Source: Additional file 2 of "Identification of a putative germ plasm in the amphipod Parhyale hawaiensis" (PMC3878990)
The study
The authors ask how germ cells are specified in this amphipod, whose eggs divide completely. They examine a distinct patch of cytoplasm at the cortex of the one-cell embryo, which they call the RNA-containing body (RCB), using RNA staining, live imaging and physical removal.

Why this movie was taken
It follows the RCB in a living embryo, starting at the one-cell stage and covering development to the eight-cell stage. This is one of a small number of embryos in which the RCB lies off-centre along the long axis of the egg. No removal or other treatment is described for it. There is no fluorescent marker: the grey-level image is surface light from incident cold illumination, in sterile artificial seawater at 25°C. In this light the RCB can appear as a pale, yolk-free area surrounded by a ring of small granules. Single panel; no clock or scale bar is visible in the frames supplied, and the frame interval is not stated. The viewing side is not stated for this movie.

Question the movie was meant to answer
What happens to the position and appearance of the RCB as the embryo divides, and for how long can it be followed?

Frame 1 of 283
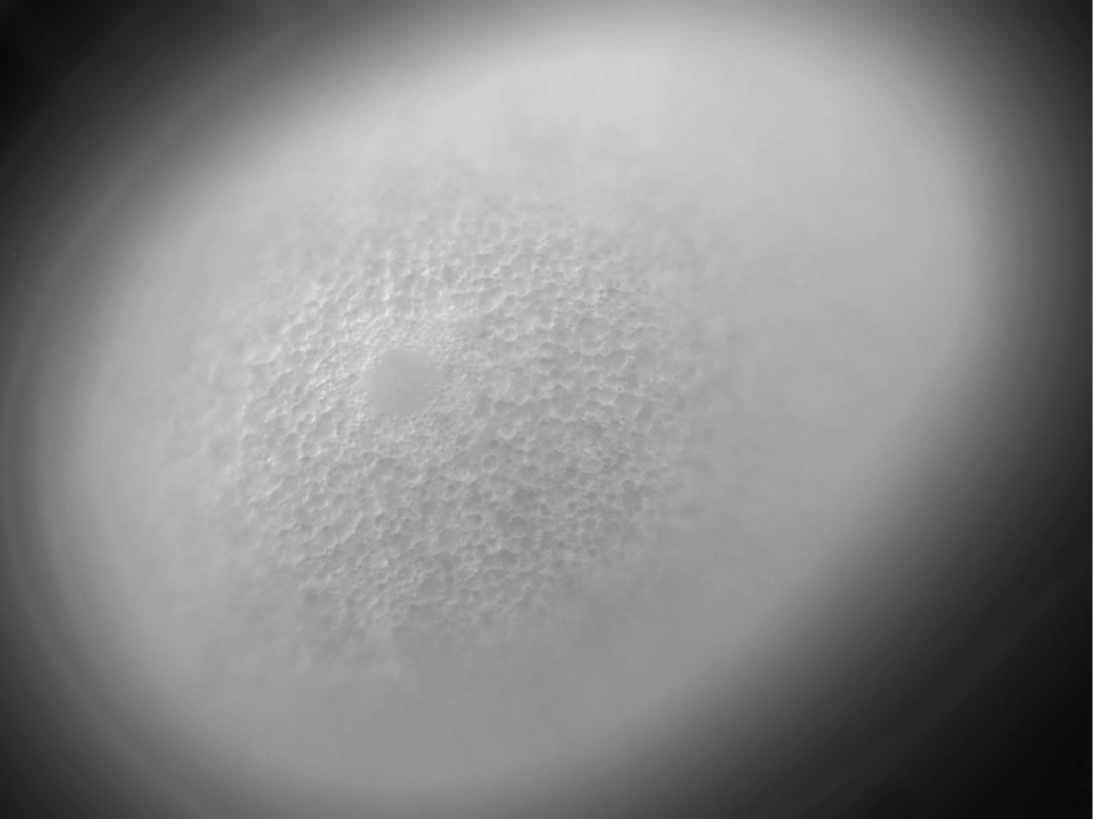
The egg is still one undivided cell packed with yolk, and its cortex already has a local specialization: the RNA-containing body (RCB). The RCB shows as a small, smooth patch from which yolk is excluded, with a collar of fine granules that gives way to the coarse yolk granules filling the surrounding cortex. Something must keep yolk out of this patch, probably a cortical or cytoskeletal anchor, but surface light cannot show the anchor or the RNA itself. The patch lies toward one end of the long axis, as expected for this off-centre embryo. No furrow crosses the in-focus cortex; the blurred margins reflect the egg's curvature and cannot be judged.

In other work, Parhyale eggs cleave completely, and an unequal third division produces four macromeres and four micromeres, each with a largely predictable fate; one micromere, g, founds the germ line. In many animals, localized maternal RNA and protein inherited by particular cells specify germ cells, so the RCB is a candidate for such germ plasm. An RNA-rich patch alone does not prove that role. This untreated embryo instead tests whether the RCB stays put, moves, is partitioned or disperses as furrows form, and whether its unusual starting position changes its course.

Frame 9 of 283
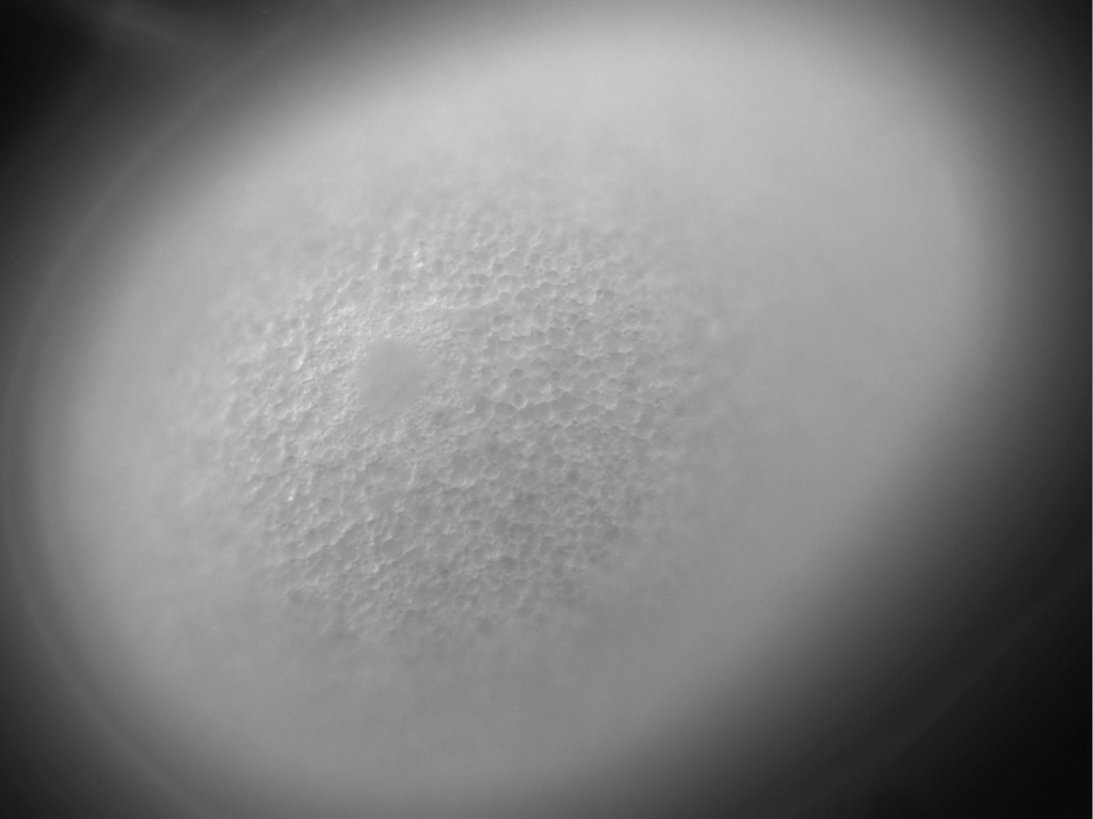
The egg remains a single cell, and its cortex stretches and flows while the RCB holds together as one yolk-free patch. Yolk granules on the RCB's side of the field slide toward that end of the egg by about a quarter of the patch's width, whereas granules on the far side hardly move and most of the egg's outline stays put. This is therefore flow within the cortex rather than a shift of the whole egg, and it spreads the visible cortex by several per cent. Slow cortical relaxation or movement of the yolk mass beneath could drive it.

The patch is carried along a little, by about a sixth of its width, and stays off-centre; it does not migrate toward the egg's middle. Its open area does not shrink, so although its collar looks slightly less sharply set off, dispersal has not visibly begun. Keeping yolk out while the surrounding granules move fits a cohesive or anchored domain better than a chance gap in the yolk.

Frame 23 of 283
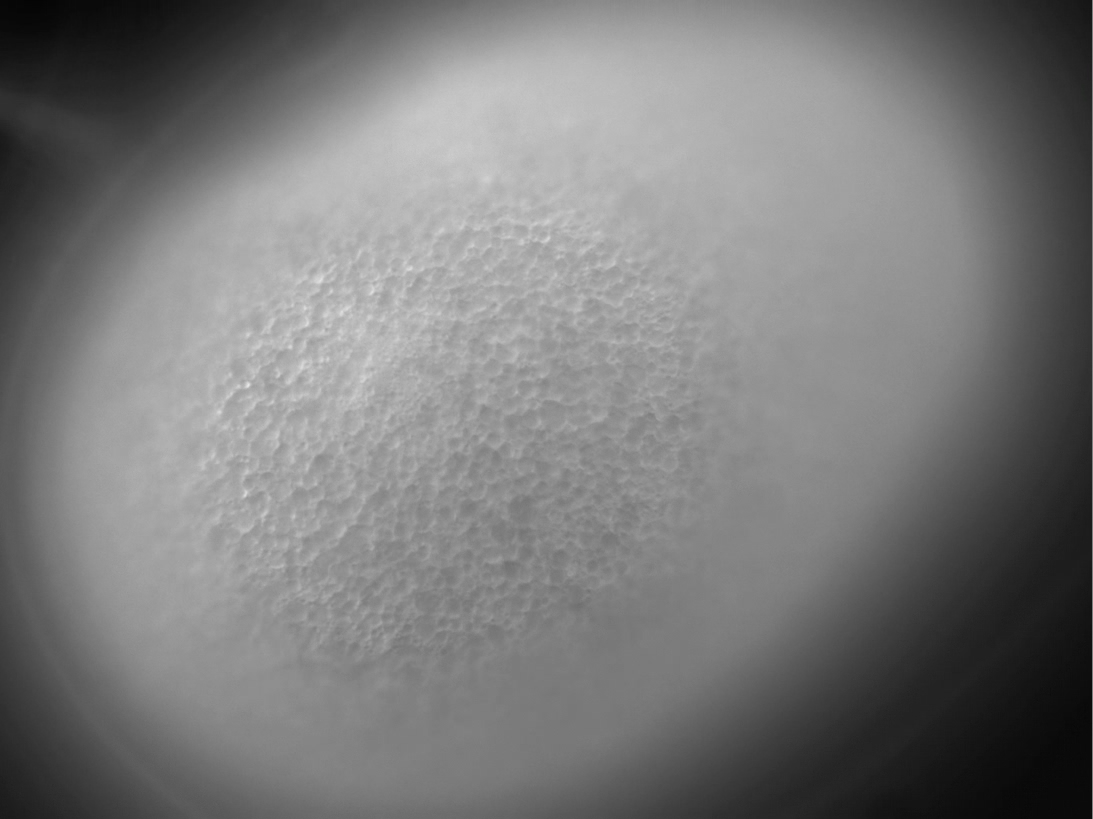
The RCB loses its open, yolk-free face at the cortex while the egg is still one cell. The patch shrinks slowly, then shuts within about three frames (12 to 15) as fine granules close in from its rim. A field of fine granules stays at the same off-centre site. The coarse yolk around it is sharply resolved, so defocus cannot explain the loss. The cortex that had been spreading now draws together by several per cent, from about frame 13, so a general cortical contraction accompanies the closure. It is too small to close the patch alone.

Probably either the RCB sinks or contracts beneath the cortex and granules cover it, or whatever held yolk out relaxes and its material spreads. A companion untreated embryo closes its RCB in the same way shortly before cytokinesis, which suggests a cell-cycle step rather than an oddity of this egg. Loss of the pale patch does not mean loss of the RNA.

In the last few frames the flank nearest the RCB flattens, drawing in by roughly 2% of the egg's length. This is probably the start of first cleavage, although no furrow yet crosses the cortex.

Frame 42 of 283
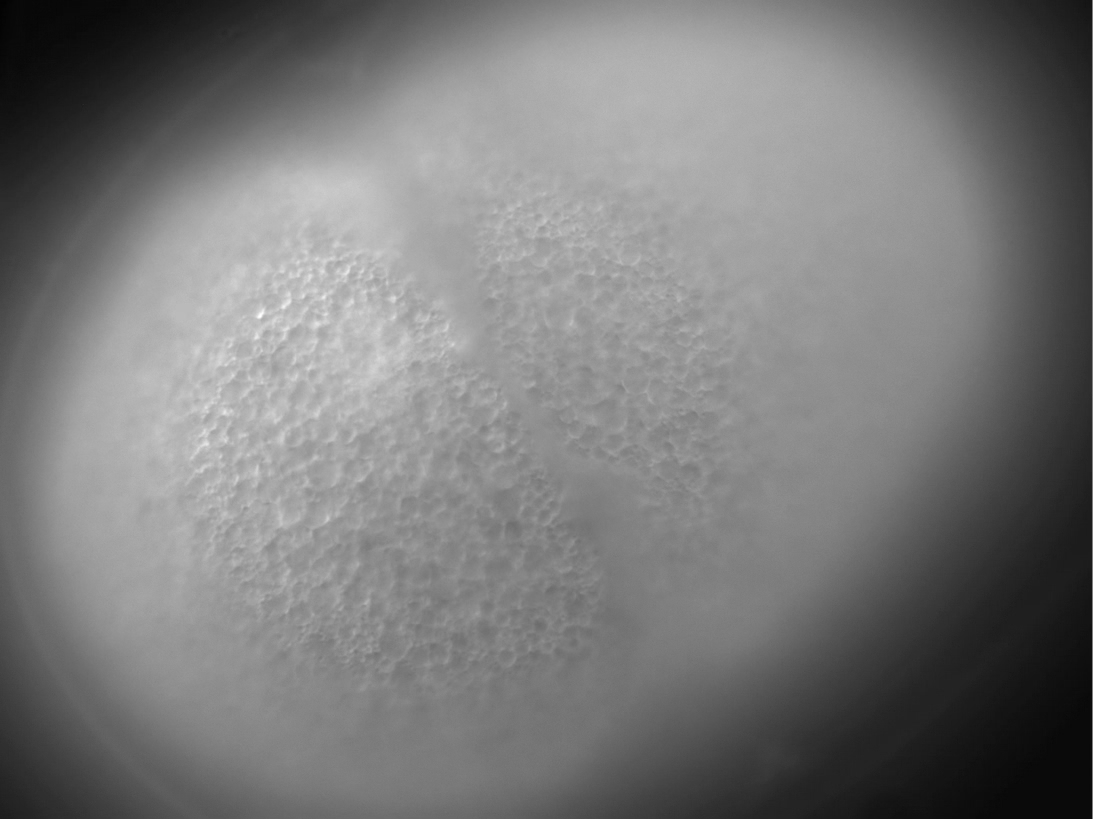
The egg carries out its first cleavage, and the visible RCB site goes to one of the two cells. The flattened flank nearest that site indents first, then the furrow quickly crosses the in-focus cortex, roughly transverse to the long axis. The main furrow passes along the edge of the fine granules, which end up in the cell at the RCB's end. No matching field appears in the sister cell, though buried or dispersed RCB material could still have been shared.

As the furrow deepens, a short side cleft cuts into the fine-granule field itself, leaving fine granules on both its lips. It closes abruptly near frame 40, while the main furrow persists. This is probably a passing contraction or fold of the cortex, not a second division, but it could also carry surface RCB material inward: in a companion embryo the furrow runs straight through the site and envelops it. A paler, finely granular area then stands out where the cleft was. Fine detail changes at the same step, so a shift in surface height or focus may help reveal it. The off-centre start probably kept the site out of the main furrow's path.

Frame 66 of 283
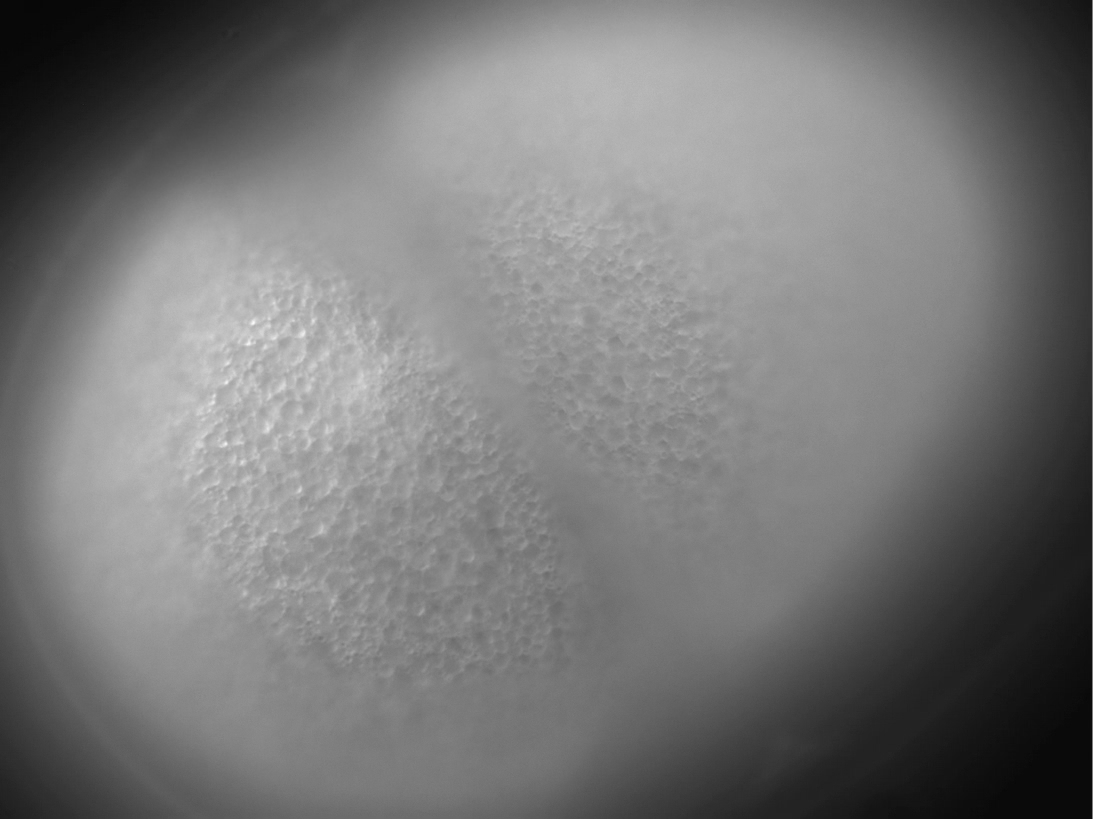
The embryo stays at two cells, and the first cleavage boundary matures into a broad, smooth valley. The narrow, ragged groove opens and straightens early as the cells' facing surfaces slope away from each other. Later, the RCB-bearing cell's shoulder beside the valley draws back further at the egg margin. Cortical tension probably rounds the cells after cytokinesis, and the later retreat may be reshaping before second cleavage, but no new furrow crosses either cell.

The RCB site stays in the same cell, close to the boundary, with no sign of transfer to its sister. Its finely granular area is soft and diffuse at first, then becomes a smaller, paler focus with fine granules clustered toward the valley. RCB material may be gathering there, or a local cortical contraction may be crowding the granules and catching light on the sloping surface. This persistence weakens the idea of complete dispersal when the open patch closed, although the RNA itself remains unseen.

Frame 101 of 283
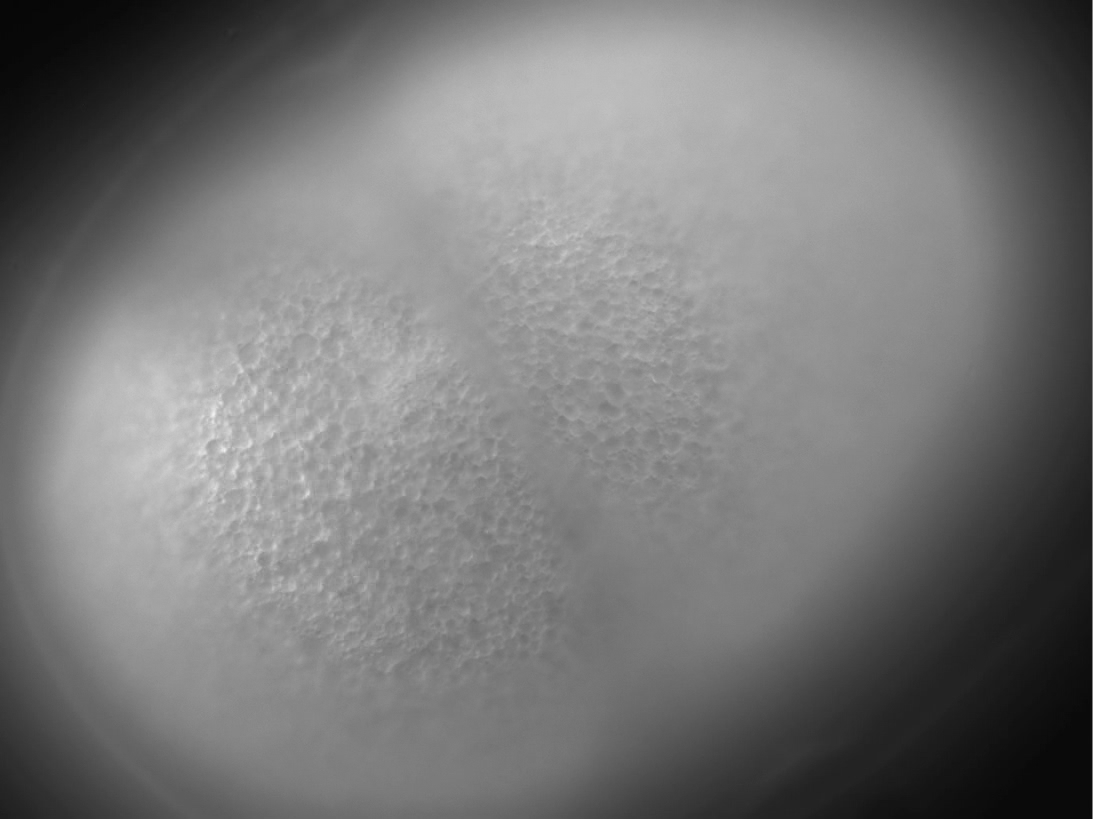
The embryo remains at two cells, and the RCB-bearing cell slowly remodels its surface between divisions. Its shoulder at the egg margin keeps drawing back from the first cleavage toward that cell's end of the egg. Recognizable large yolk granules in the nearby cortex hardly move meanwhile, which argues against rotation of the whole cell and favours local flattening or sinking of its flank. Changing cortical tension or displacement of the yolk-rich interior could cause this. It may prepare for second cleavage, but no new furrow crosses the in-focus cortex.

The valley narrows, most clearly beside the RCB site, as the facing surfaces flatten or press closer together; the two cells do not appear to fuse. The RCB site stays on its original side, now closer to the boundary. Its pale focus fades gradually into a softer, finely granular area. RCB material may be spreading or sinking, but the changing slope would also reduce reflected light, so this is not clear dispersal.

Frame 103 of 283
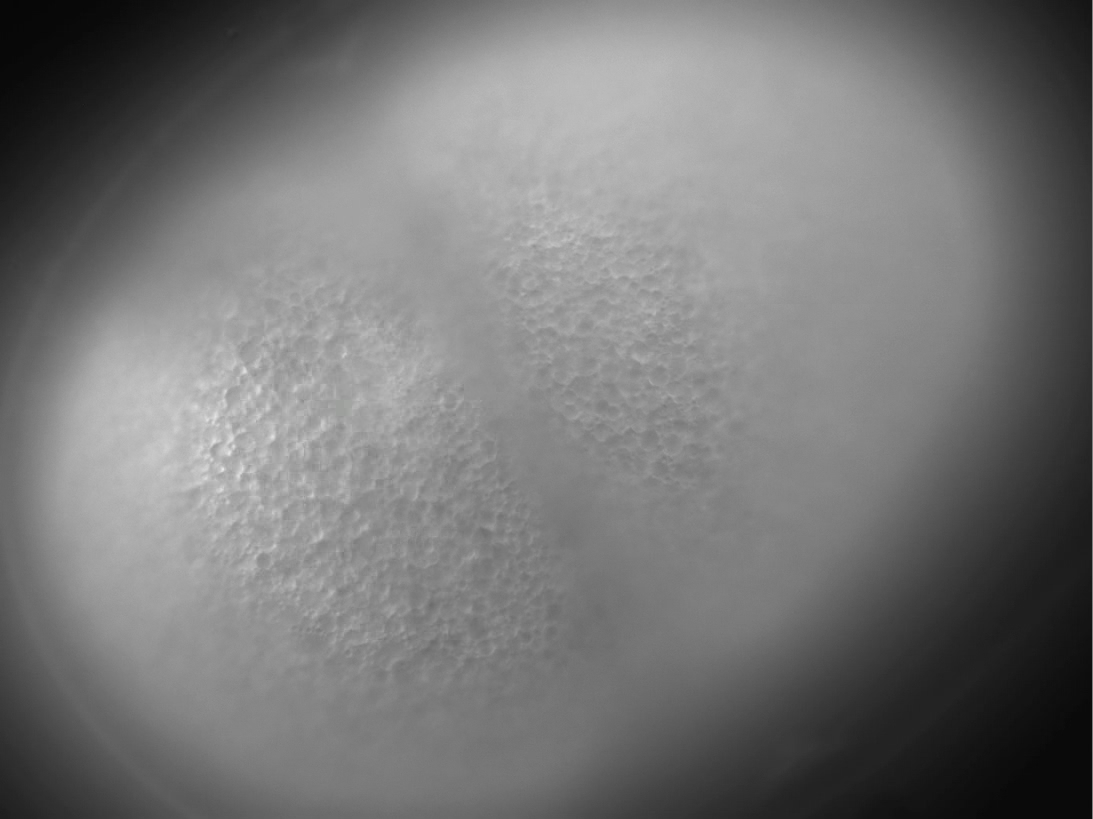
The two cells round up away from each other, quickly reversing the slow flattening of the last interval. The valley between them widens step by step along most of its visible length, and cortex beside it slopes out of focus about equally in both cells. The RCB-bearing cell's drawn-back shoulder also begins to bulge outward again. Large yolk granules farther back in that cell barely move, so its near edge is probably curving down rather than the whole cell sliding away. A rise in cortical tension would do this. Many animal cells stiffen and round as they enter mitosis, so this may prepare for second cleavage, but the nuclei are hidden and no new furrow crosses the visible cortex.

The RCB site remains in its original cell beside the valley, and its finely granular area becomes somewhat paler and easier to distinguish from the coarse yolk. That recovery favours changing surface slope, rather than lasting dispersal, as the cause of the earlier fading, though renewed gathering of material is also possible.

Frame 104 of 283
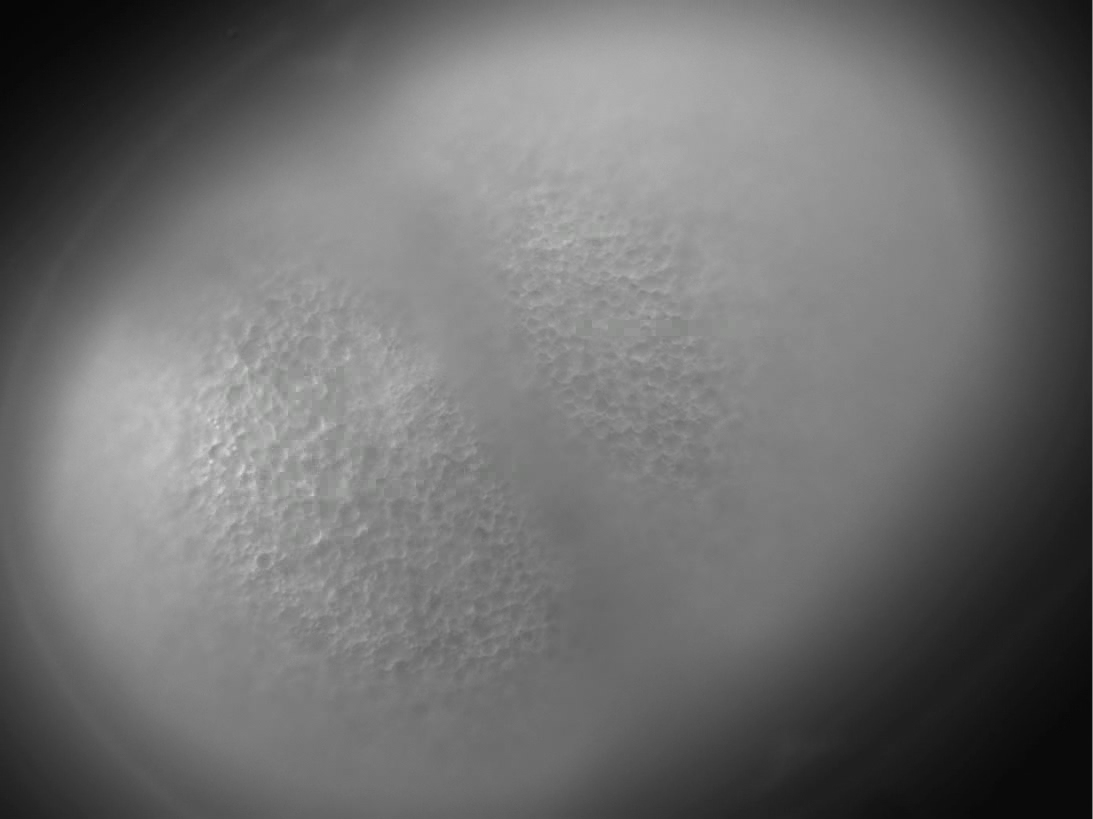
The two cells continue rounding up in this single frame step. The valley between them widens a little more, as the near edges of both cells curve down out of focus; the RCB-bearing cell contributes at least as much as its sister. Change on both sides of the contact is what higher cortical tension in both cells would produce, and it fits preparation for second cleavage. A small tilt of the egg could add to it.

The sister cell's outer flank keeps its position: the whole field dims evenly at this step, a lighting change that can make the margin look drawn in. The reshaping is therefore seen at the contact side, with only a slight further filling of the RCB-bearing cell's shoulder, and no new furrow crosses the visible cortex of either cell.

The RCB site stays in its original cell, beside the valley, as a pale, finely granular area among coarser yolk granules. Its valley-side edge is slightly softer, probably because that shoulder is sloping away. Nothing indicates that the site has moved, split or passed into the sister cell.

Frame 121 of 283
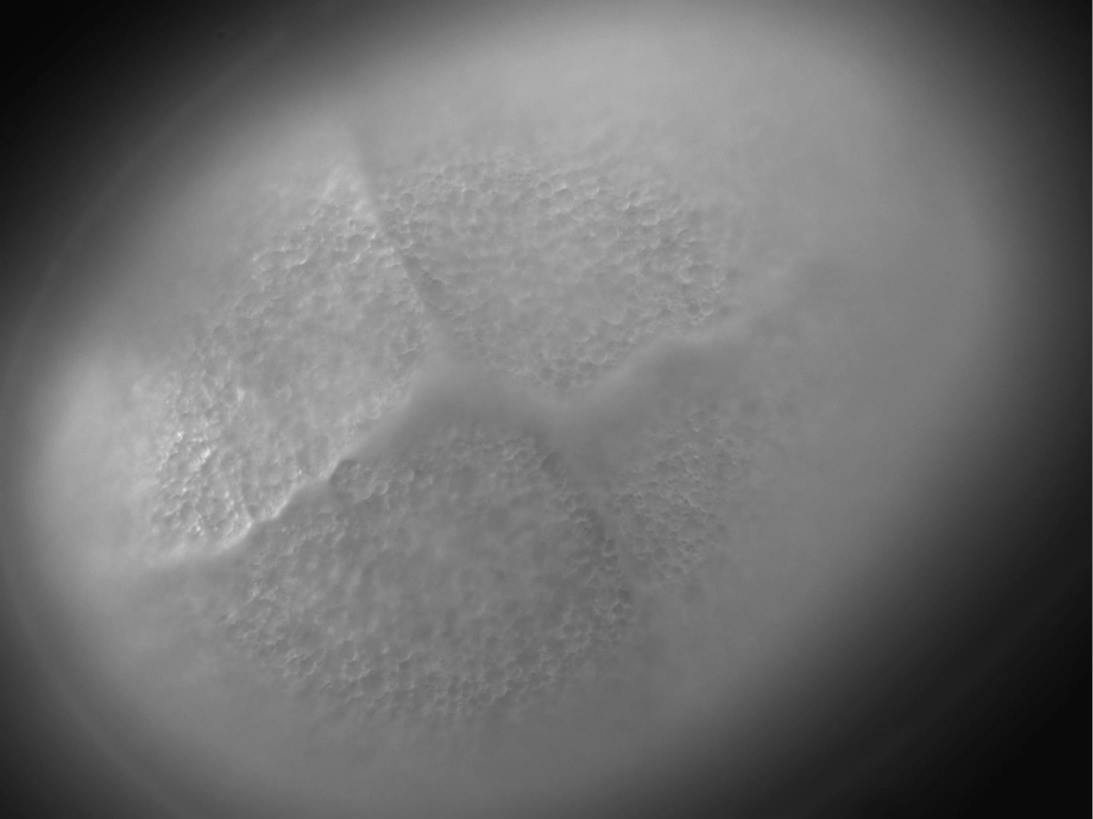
The embryo completes second cleavage on its visible face: both cells divide almost together, giving four. This supports the earlier reading of the rounding as preparation for division. The RCB-bearing cell first notches at the valley, right beside the RCB site, and furrows soon run along both cells toward opposite ends of the egg, roughly perpendicular to the first boundary. Contractile rings probably drive them, with a shared cell-cycle clock keeping the sisters in step.

The furrows meet the old boundary at slightly different points, so two diagonal cells, one from each sister, face each other across a short central groove. The cells then relax and press together, narrowing the old valley to a sharp line between one pair.

The RCB no longer escapes the furrow's path. Fine granules briefly line the new furrow's lip near the centre, in one daughter, but no distinct pale patch remains. One daughter may have inherited most of it, yet sharing or sinking into the groove remains possible.

